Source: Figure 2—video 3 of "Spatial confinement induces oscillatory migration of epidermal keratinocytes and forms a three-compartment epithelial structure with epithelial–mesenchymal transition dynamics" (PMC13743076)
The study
The authors culture human keratinocytes on microporous membranes with different pore sizes, all smaller than the cells, and test how the cells behave at the pores and what tissue they form.

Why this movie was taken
It is a high-magnification view of living cells on a membrane with 3.0 µm pores, to be compared with a companion movie of 8.0 µm pores. The cells are HaCaT human keratinocytes stably expressing GFP-LifeAct (green), which labels F-actin; no drug or knockout is mentioned. They were seeded on top of the coated membrane, and imaging began after 6 h of incubation. The confocal focus is at the level where cells enter the pores, so the membrane is seen face-on. The grey layer is not explained; it may be transmitted light. Single panel, one image per minute, about 30 distinct images; the printed clock is hour:minute, from 00:00 to apparently 00:29 (the last stamp is blurred). Scale bar 10 µm.

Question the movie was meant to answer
How does the F-actin signal at individual 3.0 µm pores change over time, if at all?

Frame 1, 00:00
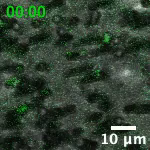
HaCaT keratinocytes lie on a coated membrane whose 3.0 µm pores are far narrower than a cell, so only a protrusion of cortex and cytoplasm can enter easily, while the nucleus would have to deform greatly to follow. In migrating cells generally, Arp2/3- and formin-driven actin polymerization pushes such protrusions out, and myosin II contraction with filament disassembly pulls them back; keratinocytes probably use the same machinery here. LifeAct binds F-actin reversibly, so its signal at a pore can report filaments arriving, persisting or being lost. The movie asks whether a pore, once entered, stays filled with actin or is repeatedly probed and vacated.

Six hours or so after seeding, cells have already put F-actin into some openings: about half a dozen separate LifeAct patches, roughly 2.5–5 µm across and so close to pore size, sit in or beside the dark shapes that are probably pores, some stretched or merged because they run obliquely or overlap. Most dark shapes hold little or no signal, so occupancy is patchy. No cell outlines or stress fibres are visible at this plane, so neighbouring patches cannot be assigned to the same cell. A single frame also cannot tell an extending protrusion from a stable or retracting one.

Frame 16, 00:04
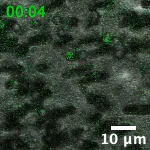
Keratinocytes load and unload F-actin at individual pores within minutes, and each pore keeps its own schedule. The lower-left pore held strong LifeAct signal until about 00:02, weakened at 00:03 and is nearly empty at 00:04. Over the same minutes a pore above the centre went from a faint trace to a compact, pore-sized patch, strongest at 00:03 and still present now. The upper-right pore dimmed at 00:01 and then recovered, while two patches on the left faded early, one of them losing its signal almost completely.

Gains and losses running side by side argue against bleaching or a uniform focus shift as the main cause. The likely explanation is local actin assembly in a protrusion entering the pore, followed by disassembly or myosin-driven withdrawal. One focal plane cannot separate these: a fading patch could be a protrusion retracting, one losing its filaments in place, or actin moving deeper into the pore.

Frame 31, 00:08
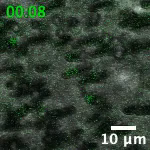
The keratinocytes complete an actin cycle at one pore while starting new ones at others. In the pore above the centre, F-actin builds again after 00:04 to a dense, pore-filling patch at 00:05–00:06, thins at 00:07 and is only a weak residue at 00:08. Counted from its first clear signal at 00:02, this patch lasted roughly five to six minutes. The upper-right pore loses its actin more gradually, and its patch is essentially gone by 00:08. The lower-left pore, nearly empty at 00:04, reloads at 00:05 and fades over the next two minutes, so a pore that has lost its actin can regain it.

Meanwhile LifeAct signal gathers in an upper-left pore from about 00:06, and in a pore just below the emptying one and another farther down from 00:07; all three persist now. The dark pore shapes stay recognizable throughout, so a small focus change is unlikely to explain these opposite trends.

The pattern fits repeated, local bursts of actin assembly followed by disassembly or withdrawal, probably as protrusions probe the openings. Actin subunits or cortex might be redistributed between neighbouring pores, but without cell outlines that remains a guess.

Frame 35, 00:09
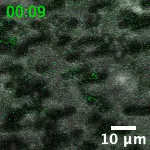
Within one minute the keratinocytes finish clearing F-actin from the pore above the centre and start concentrating it in another, so the turnover continues pore by pore. The weak residue above the centre is now gone, completing that cycle. The pore just below it, which gained actin only at about 00:07, already looks fainter and more diffuse, while a neighbour roughly 9 µm away goes from scattered LifeAct signal to a compact, pore-sized patch. That tightening probably reflects filaments assembling or being packed together in a protrusion at the opening, though a protrusion moving into the focal plane would look similar.

Other sites hold on longer: the upper-left pore keeps its actin, with added signal beside it toward the field edge, and the pore farther down remains occupied, though its patch is smaller. The fading and gathering patches lie close together, but one minute of noisy signal cannot show actin passing between them.

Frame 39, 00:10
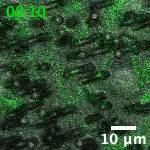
The focal plane has probably moved toward the membrane's upper face, so this minute shows a different level of the keratinocytes rather than a burst of actin assembly. LifeAct signal appears all at once in broad patches between the pores, while the pore edges sharpen and the transmitted texture changes too. Cells spreading that far in one minute would be unlikely to alter the membrane's own appearance.

The broad signal is probably basal cortical actin of cells lying on the membrane, a likely source for the pore protrusions. It is uneven, and most pores remain dark within it, so at this level too F-actin enters only a few openings. The centre-right pore still holds a compact patch, and its upper-left neighbour now contains a short streak, which supports continued occupancy there. The upper-left pore's patch has disappeared, but with the plane changed, that loss cannot be read as retraction or disassembly.

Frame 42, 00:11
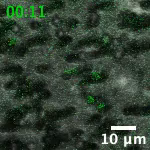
The keratinocytes still have F-actin inside several pores, now seen again because the focus has probably returned to pore level: the broad LifeAct signal between pores vanished within a minute as the pore edges softened. That reversal strengthens the reading of 00:10 as a brief view of basal cortical actin, rather than a burst of assembly and collapse.

The centre-right pore and its left neighbour hold actin at both levels, which suggests protrusions continuous with the cell above, extending some depth into the pores. The upper-left patch is visible again, so its absence at 00:10 was probably due to the focal change rather than retraction. The pore farther down, loaded since about 00:07, now holds a denser patch, and an opening about 5 µm from it, which was nearly empty at 00:09, has gained one too. The upper-right pore, empty at 00:08–00:09, carries faint signal again, so it is probably reloading. The interrupted view prevents timing these gains to the minute. Most other pores remain dark, so occupancy is still selective.

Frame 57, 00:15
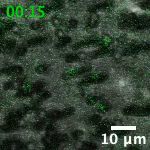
The keratinocytes keep exchanging F-actin pore by pore, and some patches outlast the five-to-six-minute cycle seen earlier. The upper-left patch weakens from 00:12 and is gone by 00:14, about six to eight minutes after it began; with the focus back at pore level, this loss more likely reflects withdrawal, disassembly or movement deeper into the pore. The upper-right pore's faint patch instead strengthens by 00:12, peaks around 00:12–00:13 and then wanes, which fits a new round of assembly at a pore that had emptied.

The centre-right pore holds a compact patch through 00:14 and only now dims, while its left neighbour fades and then refills. The lower pair drops quickly by 00:12 but keeps weaker actin, so a protrusion may lose part of its filament load without leaving. On the left, a loose patch gathers among clustered pores by 00:15, and a nearby pore gains weak signal from 00:14; both are probably early or partial entries.

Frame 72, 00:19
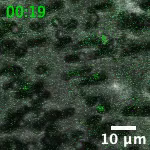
The keratinocytes reload F-actin at pores that had just lost it, so fading does not mean a site has been abandoned. The centre-right pore, dim at 00:15, stays weak and diffuse at 00:16, holds a dense patch at 00:17–00:18 and weakens again at 00:19. The upper-right pore runs nearly opposite: its patch thins at 00:16, is almost gone at 00:17, and returns as a compact patch by 00:19, some six to seven minutes after its previous peak. The centre-right pore's left neighbour also loses most of its actin at 00:17, just as the centre-right pore fills. Opposite timing at pores in the same plane argues against focus or bleaching as the cause.

Each pore probably hosts repeated rounds of actin assembly and loss. A protrusion might stay lodged while its filaments turn over, or withdraw and re-enter; LifeAct alone cannot tell. The lower pair also separates, one pore emptying by 00:18 while its neighbour keeps a compact patch, so control seems local over a few micrometres. The left cluster retains weaker, fluctuating actin.

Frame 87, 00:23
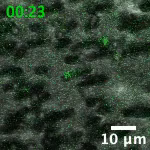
The keratinocytes switch F-actin from one set of pores to another within about two minutes, and the pores again keep separate timing. The remaining lower pore empties by 00:20, and the centre-right pore thins at 00:20 and is clear by 00:21; both stay dark through 00:23, so these losses are more than flicker. Meanwhile the centre-right pore's left neighbour, only weakly loaded at 00:19–00:20, gains a dense, elongated patch at 00:21 that shrinks toward one end by 00:23. The upper-right pore's renewed patch enlarges to a peak around 00:21–00:22 and then wanes.

A smaller patch beside it appears at 00:21, is clearest at 00:22 and is already fading, probably a brief or shallow probe. Burst length therefore varies, as expected if each protrusion sets its own balance of actin assembly against disassembly or withdrawal. Neighbours about 10 µm apart trading signal might share a cell's actin supply, but that remains a guess. The left cluster loses its actin by 00:20 and regains only a trace by 00:23.

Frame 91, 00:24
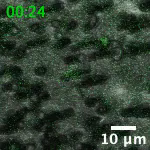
The keratinocytes keep F-actin in two of their active pores while losing it from smaller sites, though part of this minute's change may be a slight shift in focus. In the centre-right pore's left neighbour, the dense spot at one end has given way to a weaker, broader LifeAct patch along the opening. Filaments may be loosening and redistributing within a lodged protrusion, or the plane may now cut it at another depth. The upper-right pore keeps a compact, slightly weaker patch.

The brief patch beside it has lost its compact signal, which fits the short probe suggested earlier. A rounded outline a few micrometres across now shows there in the transmitted texture. It is probably a pore rim, since other pore edges also look altered, but an actin-poor membrane bulge cannot be excluded. The left cluster's trace fades again, and the centre-right pore stays dark for a fourth minute.

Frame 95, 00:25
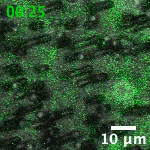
The focal plane has probably jumped again to the membrane's upper face, so this minute shows the keratinocytes' basal cortex rather than sudden actin assembly. As at 00:10, LifeAct signal appears between pores across most of the field in one step, while pore shapes and transmitted texture change with it. The signal is strongest in a broad patch on the right and weak toward the lower left, which may reflect uneven cell coverage, cortical density or membrane tilt.

Most pores interrupt this layer as dark gaps, so F-actin does not fill every opening beneath a cell. The centre-right pore, which held actin at this level at 00:10, is now largely dark here too. That favours real withdrawal or filament loss over actin merely shifting in depth. The compact patches in its left neighbour and the upper-right pore are no longer distinct, but the focus change prevents reading this as emptying.

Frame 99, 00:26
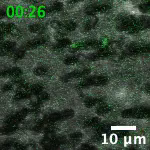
The keratinocytes have changed which pores hold F-actin: the upper-right pore keeps its patch, a new one has loaded beside it, and the centre-right pore's left neighbour has emptied. The focus has probably returned to pore level, because the broad LifeAct layer disappears from the whole field within a minute as the pore shapes become broad and dark again. This repeats the 00:10–00:11 reversal and supports reading 00:25 as basal cortex, since actin collapsing everywhere at once would not alter the membrane's own appearance.

The two patches lie about 11 µm apart in the upper half. The compact one is in the upper-right pore and about as strong as at 00:24, so its protrusion likely persisted through the focus change, although a brief withdrawal and re-entry cannot be excluded. The elongated one, densest at its left end, lies in a long dark opening to the left of it that held no distinct patch at 00:24, so this is a new local accumulation, probably fresh assembly or entry. Streaks of actin over that opening at 00:25 hint that it may reach up toward the cell body. The left neighbour went from moderate signal at 00:24 to none, and the centre-right pore is still dark, so occupancy remains selective even where basal cortex had appeared nearby.

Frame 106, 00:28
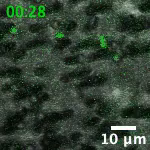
The keratinocytes start a new round of F-actin loading at several pores while one active pore unloads. The elongated patch to the left of the upper-right pore is almost gone by 00:27, so that accumulation lasted less than three minutes. Over the same two minutes LifeAct gathers at a site about 8 µm up and to the left of it, already compact at 00:27 and stronger now, and at another about 8 µm below the upper-right pore, weak at 00:27 and compact by 00:28. The second is the place of the brief patch of 00:21–00:23, so even a short probe can be repeated at the same opening. An upper-left site also lights up at 00:28. The membrane texture shifts slightly, so focus may contribute, but opposite trends among neighbours favour local assembly and loss.

The upper-right pore, which had waned by 00:24, strengthens by 00:27 and condenses into a dense patch at 00:28 without visibly emptying at pore level. This supports a protrusion that stays lodged while its filaments are rebuilt, probably by fresh polymerization, although contraction packing existing filaments could also concentrate the signal. The cells are thus still renewing pore probing late in the movie.

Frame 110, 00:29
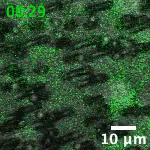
The keratinocytes' basal cortex has probably come back into view as the focus shifted to the membrane's upper face, so the four patches loaded at 00:28 cannot be judged emptied. LifeAct signal spreads between pores across most of the field in one minute while the membrane texture changes with it, as at 00:10 and 00:25; no later frame is available to confirm the reversal. The cortex is again strongest in a broad patch on the right and weaker toward the lower left, so this unevenness is reproducible and probably reflects cell coverage, cortical density or membrane tilt.

Many pores again interrupt the layer as dark gaps. Small spots remain near two of the loaded sites, perhaps the tops of protrusions, though the one at the upper-right pore is also pale in the transmitted layer and may not be actin.

At pore level, then, the movie shows F-actin repeatedly gained and lost over minutes, with separate timing at each pore; whether protrusions withdraw or only their filaments turn over stays unresolved.

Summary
HaCaT keratinocytes lying on a membrane with 3.0 µm pores push small F-actin-rich protrusions, or at least actin-rich cortex, into a few openings, and LifeAct shows this actin coming and going within minutes. Some pores were already loaded at 00:00. One above the centre loaded from 00:02, was densest at 00:05–00:06 and had emptied by 00:08, while others loaded from 00:06–00:07. The upper-left patch lasted about six to eight minutes. The centre-right pore dimmed at 00:15, refilled by 00:17–00:18 and was empty at 00:21; its left neighbour filled at 00:21 and was empty by 00:26. The upper-right pore emptied at 00:08, reloaded by 00:12, nearly emptied at 00:17, reloaded by 00:19 and was dense again at 00:28. New sites were still loading at 00:26–00:28. Most pores held little or no actin at any one time. Broad signal at 00:10, 00:25 and 00:29 probably shows basal cortex after focus shifts, not assembly bursts. Polymerization probably builds each patch, and disassembly or myosin-driven withdrawal probably ends it, but neither was tested.

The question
F-actin at individual 3.0 µm pores is transient and recurrent: patches appear, condense, fade and sometimes return, with separate timing at each pore. Most rounds last a few minutes, from under three at one late site to about ten in one lower pore (00:10–00:19). The clearest evidence is the cycle above the centre (00:02–00:08), the centre-right pore (00:15–00:21) and the three rounds at the upper-right pore. Opposite trends in the same plane argue against bleaching or focus as the main cause.

The companion 8.0 µm movie looks different: one pore gains LifeAct signal over roughly 00:04–00:17 and then holds it to 00:29, and two others stay loaded throughout, apart from one minute at 00:10 when the whole image is lost. Rapid loading and unloading is therefore seen at the smaller pores, although only three large pores are in view. One-minute sampling misses faster changes, focus shifts interrupt the record, and one plane cannot separate retraction from filament loss or movement in depth.

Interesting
1. The same pores reload after losing actin (lower-left, upper-right, centre-right, and the small site beside the upper-right pore). A protrusion may stay lodged while its filaments turn over, or it may withdraw and re-enter. Recurrence is fairly certain; the mechanism is not. In dendritic cells, LifeAct in podosomes also oscillates over several minutes, modelled as polymerization-driven protrusion against myosin contraction [PMC10202956]; whether keratinocyte protrusions use such a cycle is a guess. A membrane marker with fast z-stacks would separate the options, and Arp2/3, formin or myosin II inhibitors would test the drivers.

2. Pores only about 5 µm apart behave differently, and many remain dark beneath apparent basal cortex at 00:25. Local adhesion, membrane curvature or pore geometry may select sites. I am moderately confident of the selectivity, less so of the cell coverage. Labelling cell outlines and adhesions, and mapping pores in 3D, would test this.

3. Neighbours about 11 µm apart sometimes trade signal, as when the centre-right pore emptied and its left neighbour filled around 00:21. Over the whole movie, however, these two are only weakly opposed, and both held actin together around 00:11. They might compete for a shared actin supply or tension, but coincidence is plausible, so confidence is low. Cross-correlating many pore pairs within and between outlined cells, or locally photoactivating Rac, would test it.

